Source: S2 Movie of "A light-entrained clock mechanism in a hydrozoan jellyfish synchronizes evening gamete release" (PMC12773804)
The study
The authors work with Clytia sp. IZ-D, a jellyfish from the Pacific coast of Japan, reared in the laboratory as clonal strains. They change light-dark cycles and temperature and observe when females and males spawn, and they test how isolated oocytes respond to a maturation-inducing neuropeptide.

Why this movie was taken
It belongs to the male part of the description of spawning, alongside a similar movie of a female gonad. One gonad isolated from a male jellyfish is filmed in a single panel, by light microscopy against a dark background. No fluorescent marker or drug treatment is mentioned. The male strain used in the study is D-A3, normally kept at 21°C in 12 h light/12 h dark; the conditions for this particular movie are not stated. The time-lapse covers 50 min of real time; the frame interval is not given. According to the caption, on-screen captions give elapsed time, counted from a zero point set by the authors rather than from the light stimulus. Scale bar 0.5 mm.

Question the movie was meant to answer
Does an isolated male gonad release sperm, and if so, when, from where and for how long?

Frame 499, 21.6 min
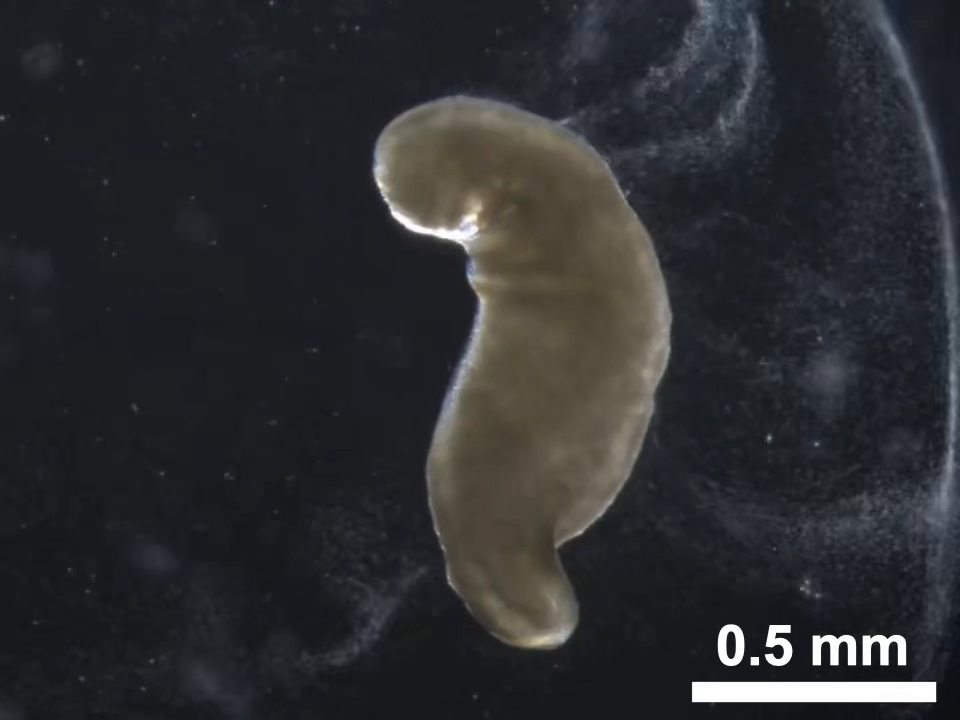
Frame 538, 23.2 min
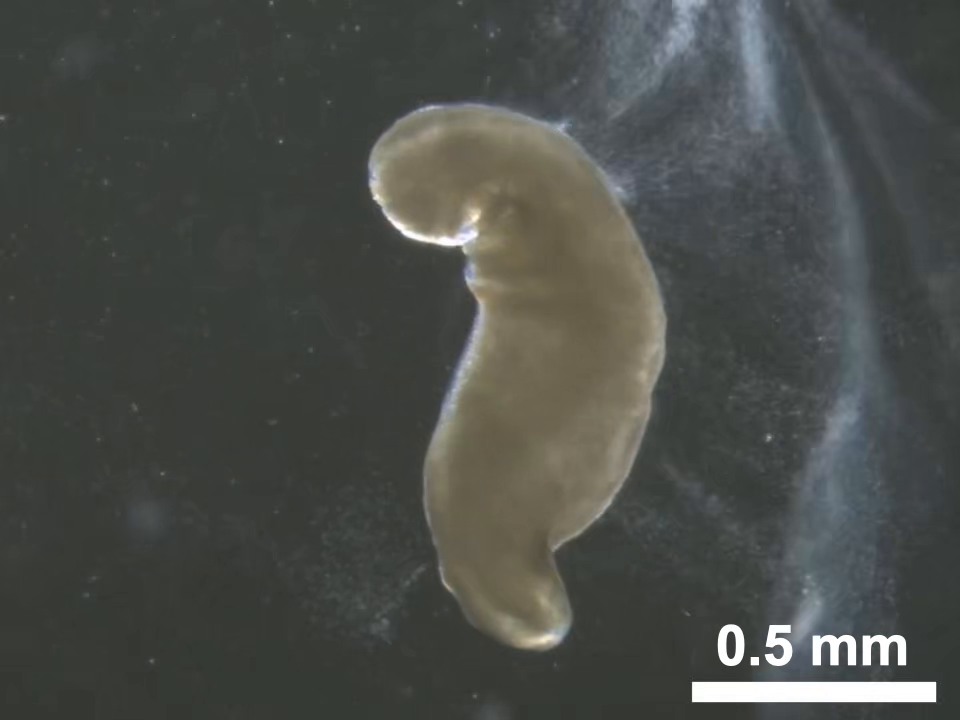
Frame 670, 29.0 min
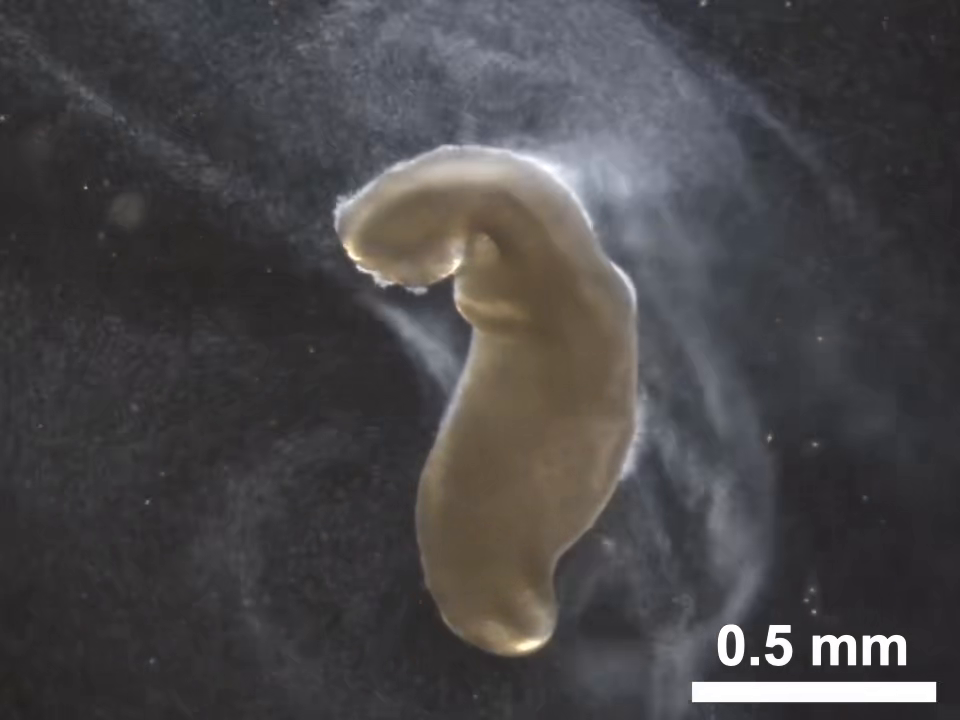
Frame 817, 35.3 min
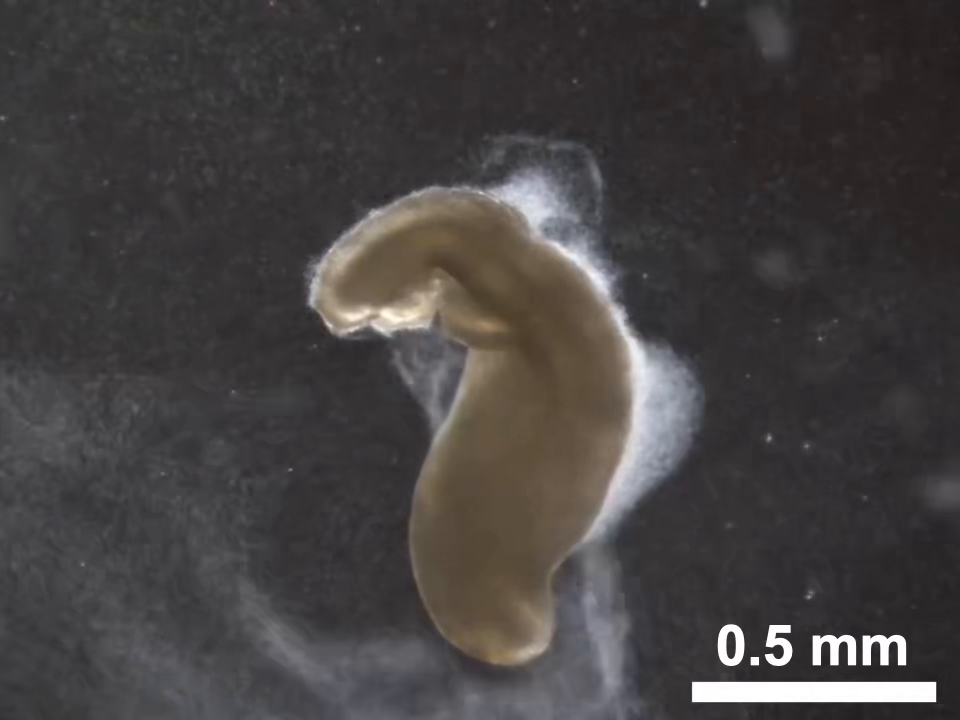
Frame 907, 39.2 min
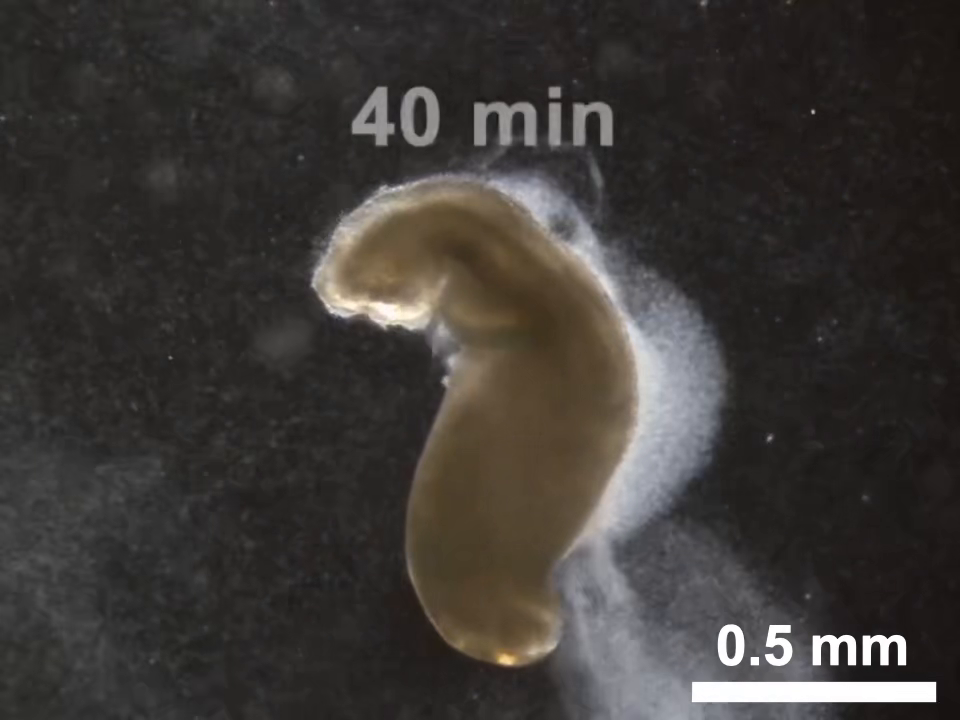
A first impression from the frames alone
Bulk release may advance along the testis as a slow front that leaves thinner tissue behind it. The frames show dense output first at the shoulder (about 24.5-29 min). A step then forms where the slimmed hook meets the still-broad body (28.6-30 min), the bump at this step turns ragged (31.4 min), and a tuft appears just below it (32 min) and grows into the mid-flank mound. The lower flank becomes the strongest convex source later (about 38-44.5 min). Paling follows the same order: hook first, mid-body by 47-50 min, lower body least. Inference: a front of sperm maturation, ectodermal opening or tissue signalling travels at roughly tens of µm per minute, so the organ does not open everywhere at once. Exceptions count against a strict wave: the early outlet near the tapered end (13.5-23 min), weak lower-flank strands by 18.6 min and the late crown burst.

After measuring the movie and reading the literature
Jellyfish testis opens piecemeal, while temporarily shrinking
In the one isolated jellyfish testis filmed, dense sperm release began near the hooked end and reached the other end later, with at least one stretch of wall lagging out of order, and the slimming that looked like emptying reversed while release was heaviest.

What cannot be tested comes first: there is one male gonad, one view and no label, so repeatability, the opening mechanism and the cause of shrinkage are untested.

The reader proposed that dense sperm release advances down the convex side as a slow front, leaving thinner tissue behind.

A rough order is present in this gonad. Dense release starts at the shoulder at about 24 min and reaches the lower flank after about 31 min. The shoulder precedes the 400-500 µm stretch in 48 of 48 near-wall analysis settings, although in only 23 of 48, with 2 the other way, at the rim itself. The step, ragged bump and tuft are also there.

The order is not strict. The 500-600 µm stretch starts before the 700-800 µm stretch, which lies nearer the shoulder, in 95 of 144 settings and after it in 16. This is one lagging stretch and no more: near the wall, 500-600 µm follows 800-900 µm in 44 of 48 settings. With the view registered on a tissue crease, the step stays in place by eye for about four minutes, although new lumps appear below it; automatic tracking was too noisy to decide. The mound below widens both ways, faster towards the tail. Weak strands leave the flank before dense release.

The thinning is not mainly emptying. Projected area falls about 18-19% by 33 min and is back at its starting value, or slightly above, by 48-50 min, when the sperm cloud is dense. A length between a tissue crease and the tail, less exposed to sperm at the outline, falls only 6% but also recovers. In the one female, the dark core loses about 40% of its area and begins to recover near 38 min; eggs leave both ends and both sides by eye. Paling starts in the hook, then neck and mid-body pale together, for which scattered light or relaxation could also account.

The best account, at about 55%, is separate outlets with a hook-to-tail bias, opening during a reversible shrinkage. A true front remains at about 25% and plume drift or roll at about 20%. Rupture and muscle action are inferences from known anatomy.

The nearest paper describes local rupture sites, with sperm held at the surface, in receptor-mutant males. Left as new are the biased timing and the shrink-and-recover cycle in one untreated testis. The source paper gives onset, duration and a still; Fig 2 shows egg numbers, not positions. Several labelled male gonads would decide between a front and separate sites.

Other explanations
1. A true travelling front of opening or competence, about 25%. For: shoulder before 400-500 in 48 of 48 near-wall settings; upper-flank correlation near -0.8 to -0.9; successively lower lumps; hook pales first. Against: the lagging 700-800 stretch, the step staying beside its crease by eye, two-way widening, weak flank strands before dense release. A front delayed or hidden at 700-800 by a fold would rescue it; not testable in one silhouette.
2. Order produced mainly by drifting plumes, gonad roll and view, about 20%. For: strands are swept tailward at 30-32 min, the hook deforms, the rim measure is threshold-dependent. Against: tufts and mound sit on the wall itself and the lower flank stays late at the wall.
Separate question, thinning as emptying: under 10% as the main cause, because size recovers during the heaviest release and in the female too. Some sperm loss within that is not excluded; the late paling could be loss, relaxation, scattered light or exposure.

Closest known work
PMC7053711 (opened by search terms), nearest: in MIH-receptor mutant Clytia hemisphaerica males after light, some local sperm release came from rupture sites of the gonad epithelium and the sperm stayed concentrated at the surface. Same: local outlets and sperm held at the wall. Left as new: hook-to-tail timing with a lagging stretch, and shrinkage with recovery, in one gonad of a different, untreated strain.
PMC5756024 (opened by search terms): gametes leave by rupture of the gonad ectoderm, which is epitheliomuscular; isolated gonads spawn. No spatial order or male shrinkage in the passages read.
PMC12779037 (opened by search terms): primer; timing may depend partly on individual oocytes; nothing on sperm outlets.
PMC9903204 (opened by search terms): Hydractinia sperm chromatin and buoyancy; no release order in the passages read.
Searches found no paper on outlet order or reversible testis shrinkage. Roosen-Runge 1962 and Miller 1979, cited in PMC5756024, were not available and may describe it.

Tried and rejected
Optical flow near the wall: the outward source seems to move tailward at 25-30 min, which would favour the reader, but it follows swept strands and was not used. First kymograph from the hook tip was disturbed by captions and tip jumps; replaced by one from the tapered tip. Automated tracking of the step was too noisy; only the crease-registered view, read by eye, is kept. My earlier broader claim that sites are generally out of order was narrowed after a check, because near-wall 500-600 µm does not precede 800-1,000 µm. Lower-flank widths at 42-46 min (up to 1.09) may include dense sperm. View a check failed before the female movie was opened.

